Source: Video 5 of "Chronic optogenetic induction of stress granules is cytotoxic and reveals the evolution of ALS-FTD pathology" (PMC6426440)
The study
The authors work on stress granules, RNA-protein assemblies of the cytoplasm studied in relation to ALS and frontotemporal dementia. They built Opto-G3BP1, in which the N-terminal NTF2L dimerization domain of the stress granule protein G3BP1 is replaced by CRY2PHR, a plant domain that oligomerizes in blue light, plus a red fluorescent protein. They test it in U2OS cells and human neurons without applying chemical or heat stress.

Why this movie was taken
It tests the construct in living human iPSC-derived neurons (made with Ngn2, Opto-G3BP1 delivered by lentivirus). Red is mRuby on Opto-G3BP1, so it shows where that protein is; there is no other marker. The neuron is intermittently exposed to a 488 nm laser (95% power, 6.5 W/cm2), each exposure followed by imaging at 561 nm, on a spinning disk confocal at 37°C. Single panel; the printed clock runs from 0 to about 4 min 51 s; the frame interval is not stated. Scale bar 10 µm. A separate movie shows the control construct without G3BP1.

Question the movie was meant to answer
Does the distribution of the red protein in the neuron change during repeated blue-light exposure, and if so how, when and where?

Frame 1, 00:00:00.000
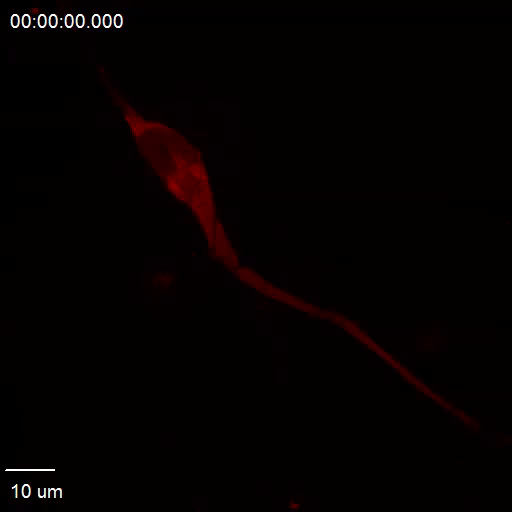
This human neuron carries Opto-G3BP1 spread almost smoothly through its cytoplasm, the largely unassembled state expected before light has clustered it. G3BP1 is an RNA-binding protein. From other work, release of mRNA from polysomes triggers stress granule formation, which G3BP1 promotes (PMC10824102); dimerized through its NTF2L domain, it crosslinks this RNA with partner proteins. Here CRY2PHR replaces that dimerization domain, so blue light absorbed by its flavin should make the molecules self-associate while the retained RNA-binding end can still hold RNA. The experiment therefore asks whether raising G3BP1 valency alone, without heat or arsenite, drives assembly in a neuron.

The mRuby signal fills the tapered cell body, a long process probably becoming the axon, and a short process at the opposite pole. The oval nucleus is much dimmer than the cytoplasm around it, consistent with G3BP1 being mainly cytoplasmic. The perinuclear cytoplasm on the side of the long process is brightest and slightly mottled, probably because the cell is thicker there and organelles exclude the protein. I see no sharp, round granules, only a slightly brighter site at the root of the short process, but coarse compression of this first image could hide small ones. The neurite is dimmer but continuous apart from a narrow gap near its base, so a soluble pool is available there too. mRuby alone cannot show whether RNA or other granule proteins join any later clusters.

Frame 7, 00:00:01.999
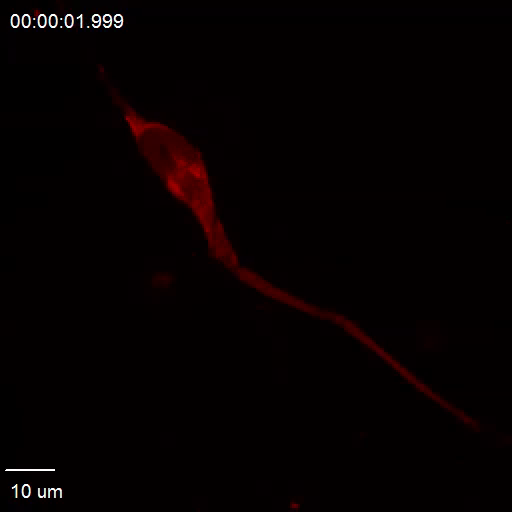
Opto-G3BP1 already shows one distinct bright spot after two seconds, at the root of the short process, at the site that was faintly brighter at the start. Elsewhere it is essentially soluble: the tapering base of the long process looks only slightly grainier, with one brighter patch along its edge, and the neurite stays smooth. That broader texture change is close to what video compression could produce, so it is at most a hint of assembly.

The mRuby signal also rises by about 15% in these two seconds, and the nucleus brightens as much as the cytoplasm. Recruitment into clusters would redistribute signal rather than raise all of it, so this gain is probably photophysics of the tag, focus or image encoding, and not assembly.

The short-process spot gains more than its surroundings, so it may be an early cluster, perhaps built on a small accumulation that existed before the light. From other work, CRY2 clusters form within seconds of a blue pulse when the module is efficient (PMC5482817), so this speed is plausible. True assembly elsewhere should sharpen into persistent spots while the cytoplasm between them dims, and that depletion is not visible yet.

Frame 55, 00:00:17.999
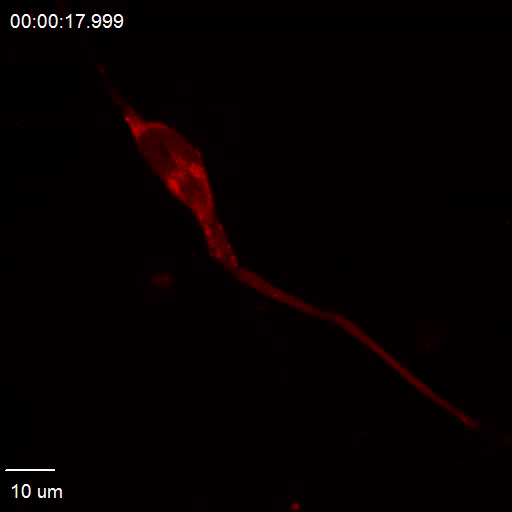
Opto-G3BP1 has begun to condense into discrete puncta, so the early graininess was probably the start of assembly. The spot at the root of the short process brightens within the first 4 to 5 seconds. Small bright spots become distinct in the tapering base of the long process by about 8 to 10 seconds, and several persist to 18 seconds, which noise would not do. One appears in the proximal neurite at about 10 seconds and soon stands about 1.6 times above the neurite around it. Another is visible near the far end of the neurite from about 8 seconds. The perinuclear patches look more contrasted but not clearly granular, perhaps because thicker, brighter cytoplasm hides small clusters. The nucleus stays diffuse.

Many small sites appearing at once suggest local nucleation: light-activated CRY2PHR probably links G3BP1 molecules, and bound RNA may add further contacts. Most protein still looks soluble, with no clear depletion between spots; the whole-cell gain in signal levels off by about 10 seconds. CRY2 clustering alone could also give puncta, although CRY2PHR on a monomeric red protein clusters little in other cells (PMC5482817), so the control without G3BP1 matters.

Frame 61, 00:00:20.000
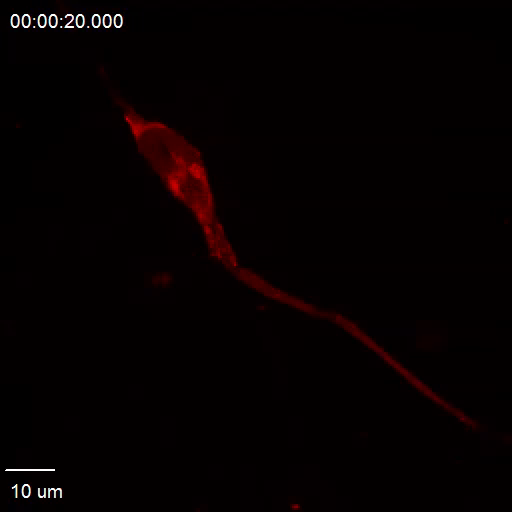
Opto-G3BP1 remains partly assembled, with no clear growth of its clusters over these two seconds. Puncta persist in the tapering base of the long process and at the root of the short one, so these assemblies outlast single frames. Their slightly softer outlines at 20 seconds are within what focus or video compression could cause, and do not show that they are dissolving.

The spot in the proximal neurite is a little dimmer but still about 1.6 times brighter than the neurite beside it, so a cluster there remains the best reading. The neurite otherwise still holds smooth, soluble protein, and the nucleus stays diffuse. Without visible fusion or depletion of the cytoplasm between spots, the clusters are probably still small and drawing on a large soluble pool. Further growth would need more activated molecules to arrive by diffusion, or small clusters to merge.

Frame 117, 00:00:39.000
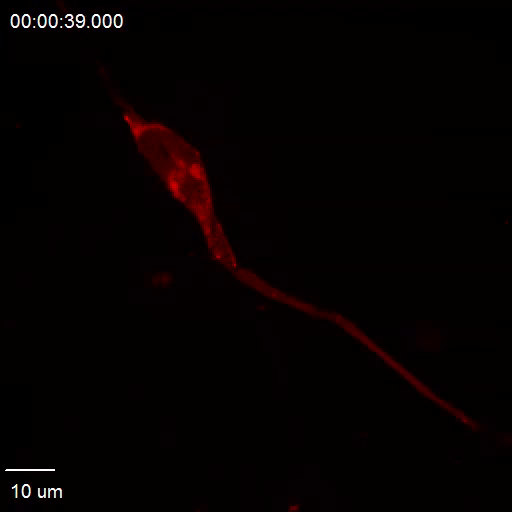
Opto-G3BP1 is now concentrating into fewer, better-defined clusters while much of it stays soluble. From about 27 seconds, compact puncta stand out at the far end of the tapering base of the long process, where the texture was finely grainy at 20 seconds. They keep roughly their places to 39 seconds, and the punctum at the root of the short process also sharpens. Growth is slow, probably because each light exposure renews the active CRY2PHR pool and more G3BP1 then arrives by diffusion. Small clusters may also be merging, but I cannot follow a fusion event.

The punctum in the proximal neurite holds its site through this whole interval, and the one near the far end of the neurite also remains. Assembly therefore seems possible in the neurite, though sparse. The perinuclear patches barely change and may be mostly organelle-shaped cytoplasm. Slight dimming between puncta could be depletion or photobleaching.

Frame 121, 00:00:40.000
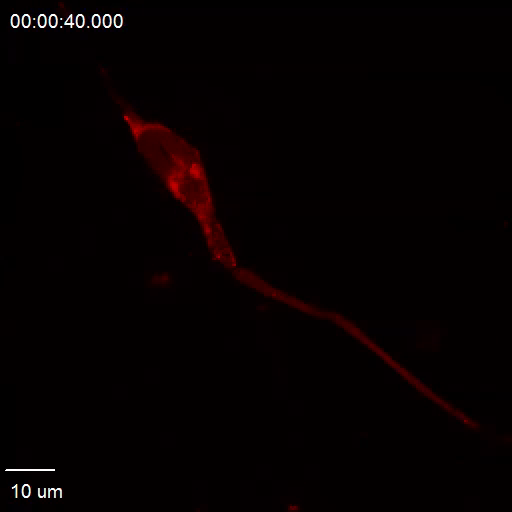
Opto-G3BP1 did not visibly assemble further in this one second. The puncta at the far end of the tapering base and the one at the root of the short process hold their places, and the small differences in their sharpness are no larger than frame-to-frame flicker.

That persistence is informative, because a soluble protein of this size would probably diffuse across a micrometre or more within a second. The G3BP1 in these spots must therefore be held in slower, larger assemblies, even if individual molecules exchange with the surrounding pool. Crowding, bound RNA or the cytoskeleton could restrain them, but mRuby cannot tell which.

The faint spot far out along the neurite also stays put, which modestly supports sparse assembly there, while the rest of the neurite and the nucleus remain diffuse. Most of the protein is apparently still unassembled.

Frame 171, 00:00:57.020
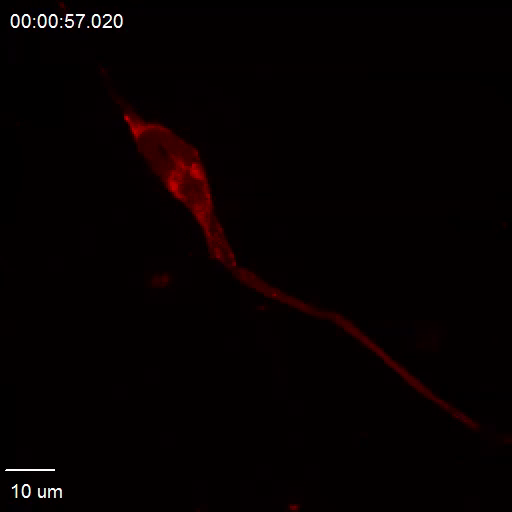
Opto-G3BP1 assembly has nearly levelled off near the cell body, but in the far neurite one small bright particle has started to travel. It sat near the end of the visible neurite until about 51 seconds, and by 57 seconds it has moved roughly 2 µm toward the cell body, at about 0.3 to 0.5 µm per second. A directed run of this kind points to motor-driven transport along microtubules rather than diffusion. In axons of other neurons, G3BP1-labelled RNA granules travel in both directions with lysosomes (PMC6890474), so it could be such a granule, or a vesicle holding mRuby; this label cannot tell which.

The punctum in the proximal neurite keeps its place throughout, which makes local assembly there more convincing, and the one at the root of the short process also remains. In the tapering base, a few spots near the neurite junction persist while others fade in and out, and the texture is softer at 57 seconds, which a small focus shift could explain as well as exchange or disassembly.

The surrounding cytoplasm still holds abundant diffuse protein. Possibly CRY2PHR activation between exposures is balanced by its dark reversion, or G3BP1 concentration and available RNA limit growth. The perinuclear patches shift slightly in outline, probably following organelles.

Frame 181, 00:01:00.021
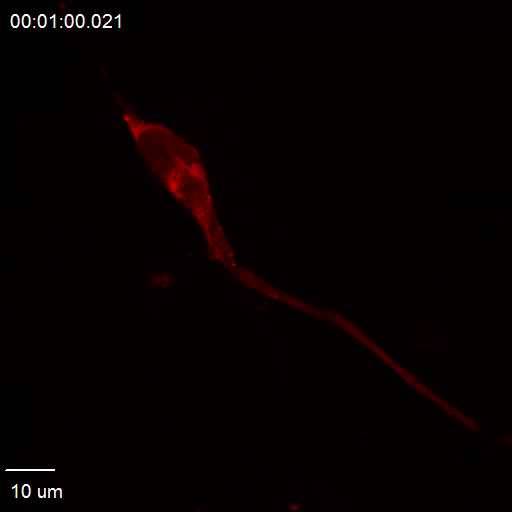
Opto-G3BP1 stays in small, fairly immobile clusters near the cell body, with at most a slight gain in definition over these three seconds. The pattern is nearly unchanged to 59 seconds. At 60 seconds, fine puncta then stand out more sharply in the tapering base, including at the neurite junction, and a small spot appears along the edge of the cell body beyond the nucleus. This supports a focus shift or compression, rather than disassembly, as the cause of the softer texture at 57 seconds. The edge spot could be a new cluster, but it needs to persist.

One perinuclear patch loses contrast in the same step. G3BP1 could be leaving it for nearby clusters, but so abrupt a change also fits a shift in focus or image refresh. The punctum at the root of the short process holds, while the proximal neurite one is fainter but still in place. The particle in the far neurite keeps moving toward the cell body, by about another micrometre, so its behaviour is clearly unlike that of the fixed clusters. Abundant diffuse protein remains, so light-driven assembly is still partial.

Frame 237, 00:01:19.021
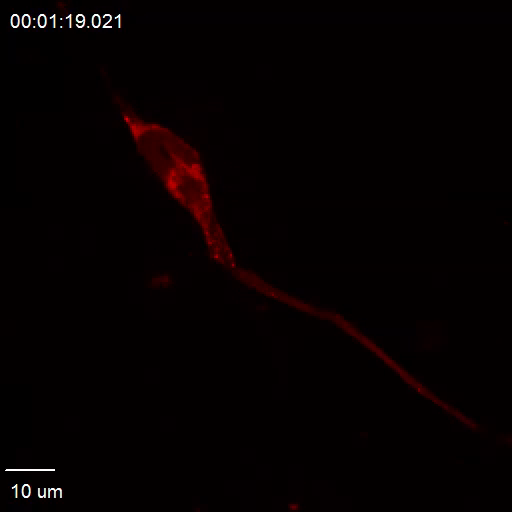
Opto-G3BP1 is condensing further in the tapering base of the long process, so my reading at 57 seconds that assembly had nearly levelled off was premature. From about 1:09 to 1:19, puncta sharpen and become more numerous along this base, clearest near the neurite junction, where fine grain lay before. They hold roughly their places, which suggests that existing small clusters are recruiting soluble protein rather than travelling and fusing. The spot on the cell body edge persists throughout, so it is probably a true cluster.

The cytoplasm between these puncta looks slightly darker. This could be early depletion as repeated CRY2PHR activation moves G3BP1 into assemblies, but the neurite dims a little too, so bleaching probably contributes. The proximal neurite punctum remains, about twice as bright as the neurite beside it.

The particle in the far neurite continues toward the cell body. It pauses for about five seconds near 1:04 to 1:09, then runs on at roughly 0.6 µm per second. Such a pause and restart suits cargo on a microtubule motor. It is therefore transport through the neurite, not a new site of distal assembly. The perinuclear patches and nucleus remain largely unchanged.

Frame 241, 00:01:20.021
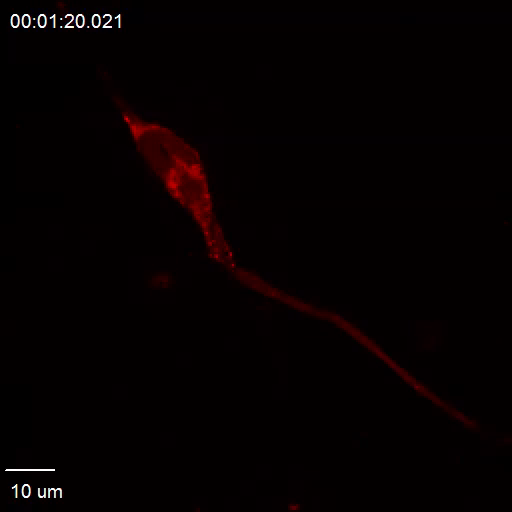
Opto-G3BP1 keeps the assembly pattern it had a second earlier, with no clear new growth. Its puncta in the tapering base look crisper, especially beside the neurite junction, but the main ones were already there at 1:19. So abrupt a gain across the whole base fits an image refresh better than a burst of recruitment. Clusters fed by diffusing G3BP1 should brighten gradually, as they did over the preceding ten seconds.

The sharper view does strengthen the case that the base holds many separate small clusters rather than one coalescing mass. Probably each grows from its local soluble pool, while crowding or bound RNA slows their meeting.

The punctum at the root of the short process holds. The proximal neurite punctum is dimmer but still about 1.7 times brighter than the neurite around it, and the drop comes in the same refresh. The particle in the far neurite is harder to see but lies a little closer to the cell body again, so it is still travelling. The perinuclear patches and nucleus are essentially unchanged.

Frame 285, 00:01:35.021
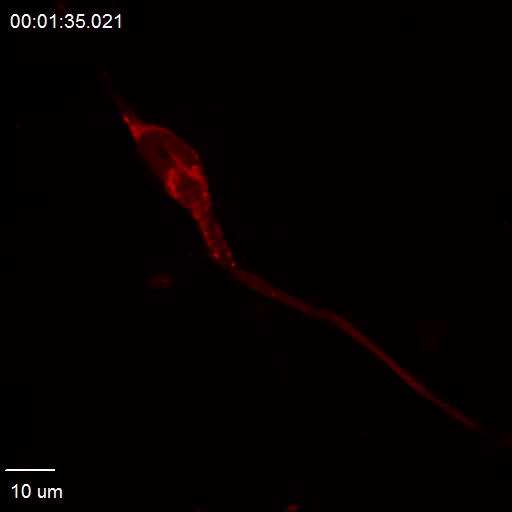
Opto-G3BP1 holds its assembled state with little net growth, though its clusters near the neurite junction may be becoming fewer and more prominent. By 1:35 two or three puncta there stand out while several neighbours have softened. Larger clusters could be gaining protein from smaller ones by exchange or merging, but I see no fusion, and a small focus change could hide the fine spots. The puncta that remain barely move, as does the one at the root of the short process, so they are still restrained by crowding, bound RNA or the cytoskeleton.

The proximal neurite punctum keeps its site and is about twice as bright as the neurite around it by 1:30. By contrast, the particle farther out goes on toward the cell body, having covered about 15 µm since 0:52 at an average near 0.4 µm per second, and becomes hard to follow after about 1:30. Fixed and moving mRuby-bearing structures therefore share the neurite, and distal assembly in place is unproven.

The perinuclear signal now outlines a dim, rounded area more clearly, probably an organelle-rich zone that excludes G3BP1. Plenty of diffuse protein remains, and its slight dimming could be bleaching as well as depletion.

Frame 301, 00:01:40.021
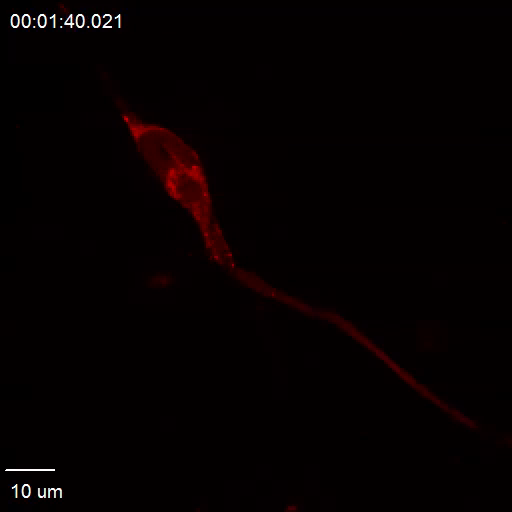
Opto-G3BP1 assembly is essentially steady over these five seconds. The puncta at the neurite junction, at the root of the short process and in the proximal neurite all keep their places, so the clusters remain stable and restrained while plenty of protein stays diffuse.

The only clear change comes in the last second. One of the most prominent puncta near the junction loses brightness, its neighbours look more equal, and the perinuclear patch turns grainier, with small dim gaps. Cluster dissolution or exchange could do this, but so sudden a change across the whole cell fits a focus or image refresh better. My suggestion at 1:35 that clusters were becoming fewer and more prominent is therefore weakened; many small clusters coexisting without coarsening is the safer reading.

The perinuclear grain might be small clusters hidden until now among organelles that exclude G3BP1, but it needs to persist. The neurite's diffuse signal is slightly dimmer without new puncta there, which favours bleaching over local recruitment.

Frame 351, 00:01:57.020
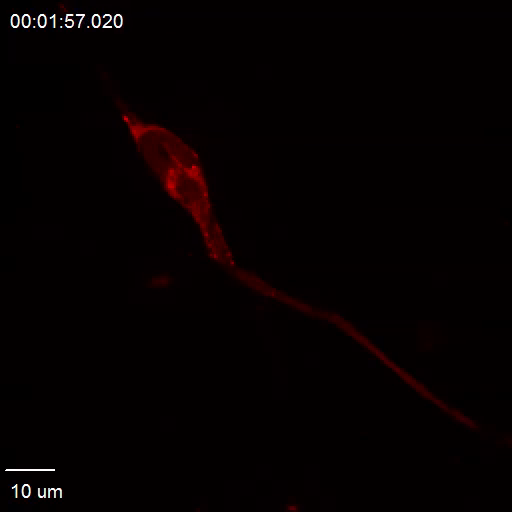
Opto-G3BP1 stays partly assembled, with little net growth over these 17 seconds. Puncta persist along the tapering base, at the neurite junction and at the root of the short process without travelling or visibly fusing. The finest ones look softer by 1:57, but the main sites remain, so this is not clear disassembly. New recruitment is probably now roughly balanced by CRY2PHR dark reversion and exchange, or limited by slow encounters between restrained clusters.

The spot on the cell body edge beside the nucleus is more distinct from about 1:45 and holds its place, which supports a real cluster there. The perinuclear grain seen at 1:40 instead smooths out again, so my suggestion of hidden clusters there loses support; G3BP1 excluded by organelles explains that pattern better. The proximal neurite punctum persists, though fainter at the end, and no site appears farther out. The abundant diffuse signal shows that assembly is still far from consuming the soluble pool.

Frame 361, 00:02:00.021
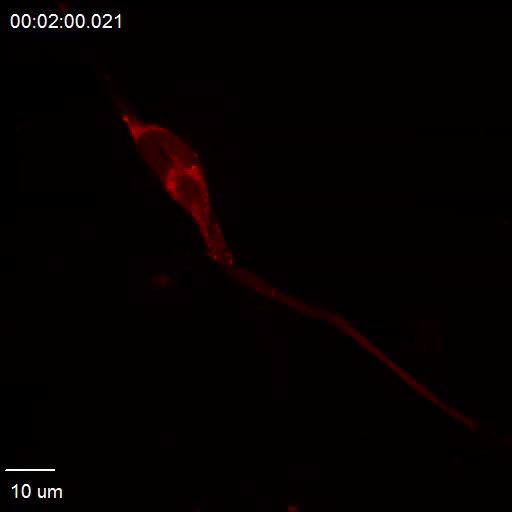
Opto-G3BP1 shows no clear new assembly over these three seconds. Its clusters in the tapering base, at the root of the short process and in the proximal neurite all keep their places, so they remain restrained and outlast the gaps between single images, while much of the protein stays diffuse.

The base changes little to 1:59. At 2:00 its puncta beside the neurite junction look crisper, with darker cytoplasm between them, and the cell-edge spot by the nucleus softens. Similar whole-cell jumps came at 1:00, 1:20 and 1:40, a 20-second rhythm that points to image refresh rather than bursts of CRY2PHR-driven recruitment, so the softening at 1:57 was probably not disassembly.

The darker gaps could still reflect local depletion that built up earlier, but the neurite is dimmer too, so bleaching remains possible. A faint spot farther out in the short process appears only at 2:00 and needs to persist.

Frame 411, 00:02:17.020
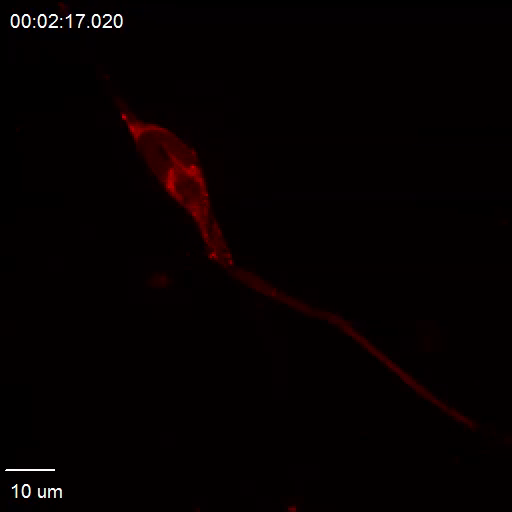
Opto-G3BP1 is concentrating a little further at the neurite junction, gradually this time rather than in a refresh-like jump. From about 2:08, one punctum there becomes more prominent and stays so to 2:17, while the fine grain around it softens. This partly revives my 1:35 idea of fewer, more prominent clusters. It is probably recruiting soluble G3BP1, or gaining it from smaller neighbours by exchange, though compression could also hide fine spots. On the other side of the junction, one of two puncta has crept about half a micrometre along the cell edge toward its neighbour; they remain separate, so I see no fusion.

Small spots also stand out along the edge of the cell body between the nucleus and the tapering base from about 2:11, suggesting that assembly extends there. The punctum at the root of the short process keeps its brightness. It shifts outward by about half a micrometre, but the cell edge shifts similarly, so drift is likelier than transport.

The proximal neurite punctum stays put without growing, and the faint spot farther out in the short process is no longer distinct. Perinuclear G3BP1 smooths around the dim, organelle-like area, and much protein remains diffuse.

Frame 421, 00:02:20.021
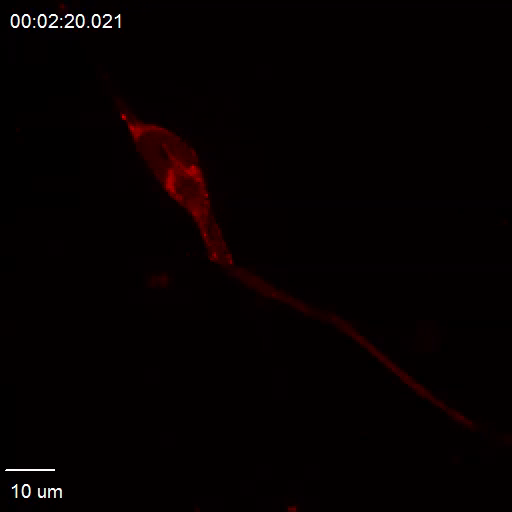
Opto-G3BP1 stays clustered at the same sites, with no clear new assembly over these three seconds. The dominant punctum beside the neurite junction does lose prominence: it is already softer at 2:19, and by 2:20 it is closer in brightness to its neighbours. The final step falls on the 20-second refresh, but the softening began before it, so a small focus shift or real exchange of G3BP1 with the surrounding pool could contribute. My 2:17 reading of a few clusters gaining at their neighbours' expense is therefore weaker.

The puncta at the root of the short process and along the cell edge between nucleus and base hold their places, so the edge spots now look more like true clusters. The proximal neurite punctum is dim, about 1.6 times as bright as the neurite beside it, but hardly changes within these three seconds and does not disappear. Diffuse protein remains plentiful in the cell body and neurite, and assembly is still partial.

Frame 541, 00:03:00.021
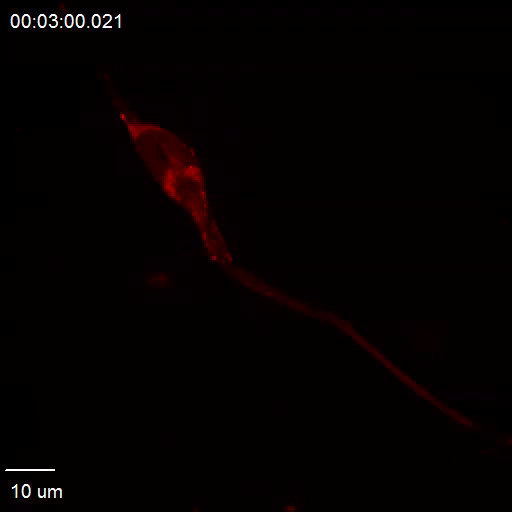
Opto-G3BP1 keeps assembling slowly along the cell margin, while a small bright particle travels through the proximal neurite toward the cell body. The particle appears beyond the fixed neurite punctum at about 2:26, runs some 4 µm to reach it by 2:31, is not separable from it for a while, and emerges on the cell-body side by about 2:50. It then continues at about 0.25 µm per second to 3:00. It may be the particle that left the far neurite at 0:51, but it was lost in between. Its runs and pauses suggest motor-driven cargo that passes the fixed cluster without carrying it away.

The fixed punctum sharpens by 2:25, just before the particle arrives, and reaches about three times the neurite signal while they overlap. Summed light may explain part of this, as it dims after they separate and in the 3:00 refresh.

A punctum on the cell edge beside the nucleus sharpens from about 2:33 and persists to 3:00, and a row of puncta runs from the perinuclear region toward the neurite junction. Clusters are probably easier to see where the cell is thin, so a marginal preference is not shown. Diffuse signal in the neurite and nucleus has dimmed too, which suggests bleaching.

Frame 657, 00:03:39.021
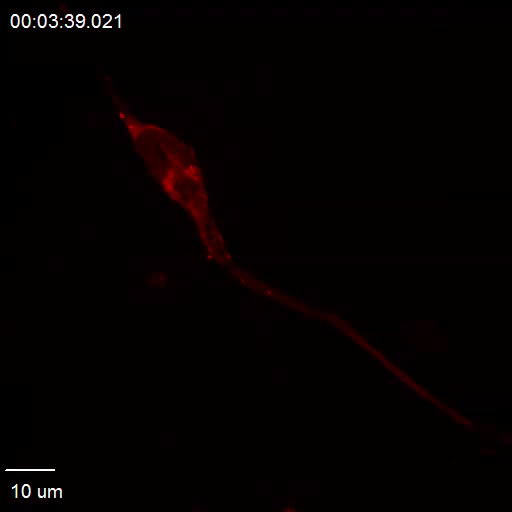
Opto-G3BP1 clusters at the neurite junction rearrange, while the neurite gains a second fixed spot. The travelling particle reaches the neurite's base at about 3:09, steps back about a micrometre, and from about 3:13 a faint punctum holds there. It is probably the arrested particle rather than new assembly. The older neurite punctum stays at its site and stands nearly three times above the neurite around it by 3:24. Bleaching alone would dim both, so G3BP1 is held there and probably still recruited.

At the junction, one dominant punctum moves about a micrometre sideways between 3:02 and 3:11 while the cell barely shifts, so it is not rigidly anchored. Across the junction, the two puncta that had drawn within about a micrometre are no longer resolved after about 3:20, leaving one between them. They may have fused, but their summed signal does not carry over and the step falls near a refresh, so loss of one fits as well. This remaining punctum and the dominant one stay separate, about 4 µm apart.

In the short process, a second punctum lies between the older one and the cell body throughout. In the tapering base, dim gaps between puncta are clear by 3:32 and remain, which favours local depletion or G3BP1-excluding organelles. Much protein remains diffuse.

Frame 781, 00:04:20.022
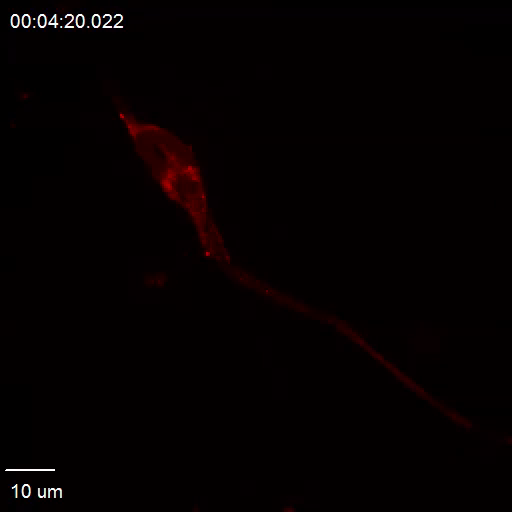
Opto-G3BP1 is holding its assemblies rather than adding many new ones, and its main clusters outlast a general dimming of the neuron. The punctum at the root of the short process stays compact and in place. The dominant one at the neurite junction is, if anything, brighter above its surroundings while the diffuse signal weakens. Bleaching should fade both pools, so G3BP1 is being held there, probably with continued recruitment from the soluble pool.

The junction punctum creeps less than a micrometre toward the cell body. The neurite punctum shifts slightly the same way, so local movement of the cell is likelier than active transport. Its partner across the junction lasts to 4:13 but is much dimmer at 4:20, as are the fine grains and dim gaps in the base. This falls close to a 20-second refresh, so it is weak evidence for dissolution.

A small spot on the cell edge beside the nucleus reappears by 4:07 and persists, supporting a true cluster there. The neurite punctum remains nearly three times as bright as the dimmed neurite around it. The fainter second one nearer the junction also stays fixed for most of this interval but is hard to see by 4:20, so the particle that probably settled there has not resumed its run.

